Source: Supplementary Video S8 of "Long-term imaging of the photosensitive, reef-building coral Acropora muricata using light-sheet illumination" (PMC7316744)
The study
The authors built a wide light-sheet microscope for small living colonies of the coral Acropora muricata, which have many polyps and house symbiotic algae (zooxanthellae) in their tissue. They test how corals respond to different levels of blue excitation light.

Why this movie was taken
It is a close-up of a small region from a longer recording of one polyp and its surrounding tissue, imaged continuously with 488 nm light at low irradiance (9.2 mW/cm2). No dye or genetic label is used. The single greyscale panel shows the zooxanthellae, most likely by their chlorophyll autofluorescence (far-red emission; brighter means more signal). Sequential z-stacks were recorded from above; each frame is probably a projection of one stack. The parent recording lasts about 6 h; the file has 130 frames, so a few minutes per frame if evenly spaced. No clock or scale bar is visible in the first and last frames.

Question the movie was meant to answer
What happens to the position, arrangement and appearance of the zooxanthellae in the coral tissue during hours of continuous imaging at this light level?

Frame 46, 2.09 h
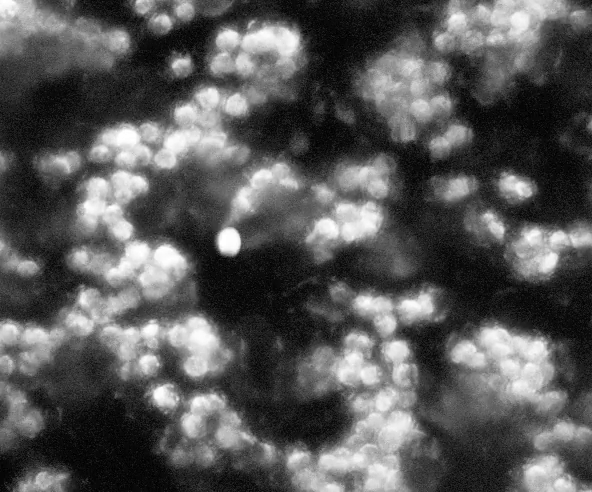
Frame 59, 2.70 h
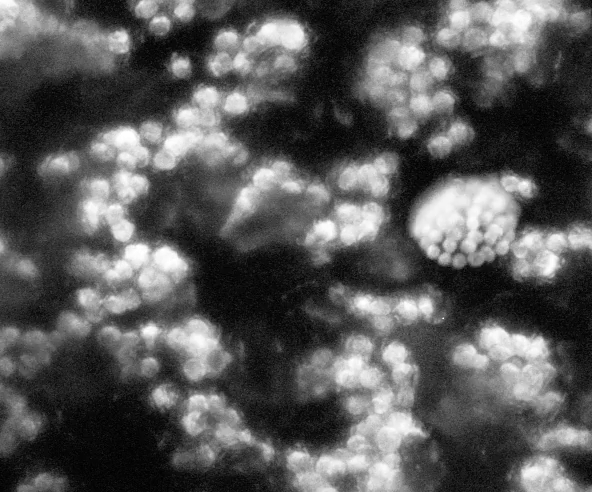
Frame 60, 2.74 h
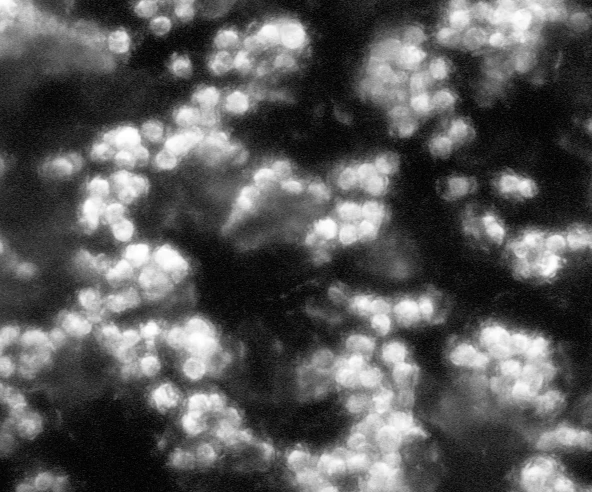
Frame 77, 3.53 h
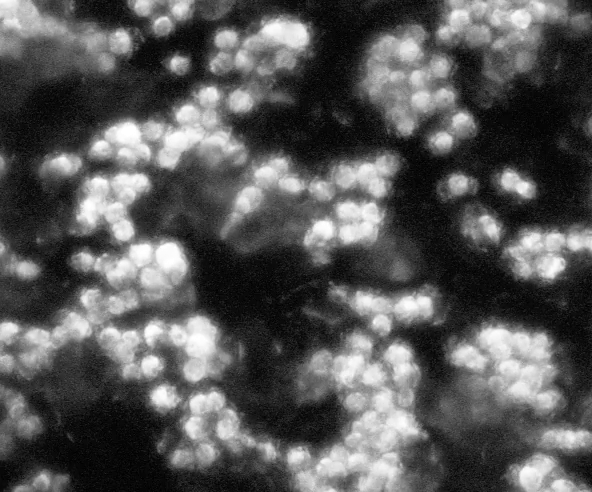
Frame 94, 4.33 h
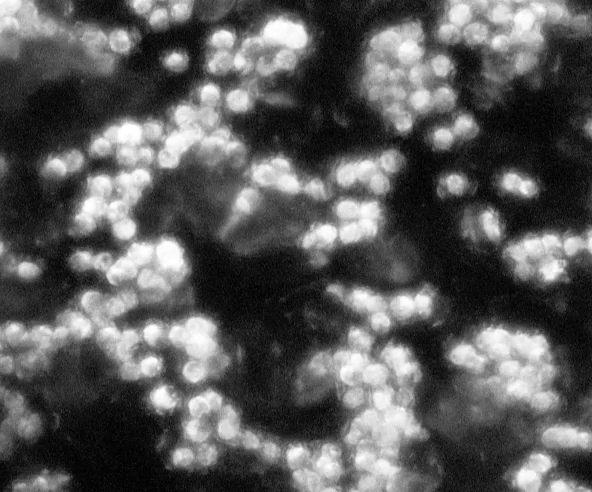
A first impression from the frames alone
Recurring spherical bodies packed with evenly spaced alga-like cells may be one kind of organism or pellet. Seen: several visits by smooth-edged, nearly spherical bodies of similar width, about five algae across, filled with round cells that look smaller and more regularly spaced than the residents. In the clearest views (2.70 and 4.42 h) discrete cells stand apart along one edge, and at 4.42 h one cell sits just outside the outline. At 4.60 h the edge is scalloped by cells. From the notes: strong chlorophyll signal, little added host fluorescence, no tentacle reaching the area. Established: corals expel algae, and some reef ciliates and acoel flatworms carry or ingest Symbiodiniaceae. Inference: repeated similar size and packing suggests a definite unit rather than random debris. Candidates are expelled gastrodermal pellets, an alga-filled ciliate, a small acoel, or a colonial alga. The loose edge cells favour a pellet shedding algae; a constant shape and directed motion would favour an animal. One body returning several times is possible.

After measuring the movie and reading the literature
Alga-packed spheres repeatedly drift across living coral
During six hours of filming, unattached spheres roughly 50 micrometres wide and packed with alga-like cells repeatedly passed over a living coral, but the images cannot say whether they are aquarium organisms or clumps shed by the coral, nor how many there were.

Living coral tissue in this recording is nearly still, yet spherical bodies full of alga-like cells appear over it in one stack and are gone in the next. All four visits listed by the first reader are real, and frame 55 adds another. The wider parent movie S7 shows such objects from about 0.6 h to the end: 66 automatic events in 52 of 130 frames, a count inflated by smears, repeats and a few false hits.

The tests that would identify them, unprojected stacks, fast imaging, and staining or sequencing, cannot be run on these files. Identity and motility are therefore untested.

Are they one kind of object? Probably, but the evidence is thinner than it looks. Of 20 measured appearances, 13 are 44.7-54.0 um across; 7 are outside, mostly cut, dim or doubled images. The six most complete discs are 49.7-52.3 um, but they were chosen by eye and come from three time clusters. One returning body could give this. The visible face shows about 19-25 units, 7-8 um apart; regular spacing was not tested against random packing, and smaller cell size is only weakly supported. Isolated discs without stalks rule out tentacle tips for those frames.

In one episode, eight consecutive stacks have a body within about 165 by 190 um. That suggests lingering: swimming, a mucus tether or an eddy are equally possible. Similar bodies appear in S10, a separate high-light recording, among fouling algae and over tissue at 5.2-5.3 h, before rupture began at 9 h; most of the ranked S10 examples, however, are later than that. Green signal rose in 10 of 20 appearances and fell in 10, so it does not separate coral tissue from another organism. A cell just outside one body in frame 96 favours a loose clump.

A small aquarium organism is slightly favoured, about 50%, over a pellet or tissue spheroid shed by the coral, about 40%. This is inference.

The source text read describes stable zooxanthellae and does not mention these bodies; Fig. 4 shows only the start and end. The supplement PDF was not opened. Expulsion of algae from unstressed acroporids is known, but the nearest paper opened sieved its water at 20 um and should have removed intact bodies of this size. What is left as new is only their imaging over live coral.

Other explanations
1. Pellet or gastrodermal clump shed by the coral, or a rounded tissue spheroid, about 40%. For: units near zooxanthella size, loose cell, scalloped edge; expulsion is established. Green does not exclude it: it rose in 10 of 20 appearances, which may be host signal or chlorophyll bleed-through, and parts of tentacles also look low in green. Six of 7 ranked S10 bodies postdate the start of tissue rupture. Against: size clustering; no release seen in the frames viewed.
2. Tentacle tips, about 3%. Tips resemble cell-packed domes, but the discs in frames 42, 73-79 and 109-111 are isolated.
3. Imaging or splicing artefact, under 2%. The bodies are in both S7 and S8 at matching places and move independently of the tissue. Cut, lens and multiplied shapes are probably z-scan motion artefacts.
4. Mixed or other, about 5%.

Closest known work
Nearest opened: PMC4262390 (keyword passages): acroporid corals at 27 C expel Symbiodinium without heat stress. Same: algae leaving unstressed acroporids. Different: water was sieved through 20 um mesh, which should remove intact 50 um bodies; no match for 'pellet'. Left as new: only the imaging of intact, roughly 50 um alga-packed bodies passing over live A. muricata.
PMC7316744 (source, opened): same recordings; bodies not discussed in text read.
PMC4964940 (opening only): ciliate Philaster with white syndrome in A. muricata; diseased tissue, no such round body described there.
PMC4847765 (opening only): mechanisms of algal loss, including detached host cells; no such spheres in the opening.
PMC3325950 (opening only): cultured coral cells forming 'proto-polyps'; culture, not an intact colony.

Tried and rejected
Green channel as proof of origin: 10 of 20 up, 10 of 20 down, so uninformative. Red-green correlation in bodies was also mixed (-0.33 to 0.76). Cell size against residents: biased. Counting bodies or speed from multiple copies: not possible in projections. S10 size match: the frame-12 body is 72 x 56 px with resident alga width 10 px, about 6 alga widths, near S7's 54/8, but smeared and unscaled. Detection in S3 and S6 swamped by tentacles. Searches gave no direct match. The first multi-term text search missed a term that is present, so it is not used as evidence.

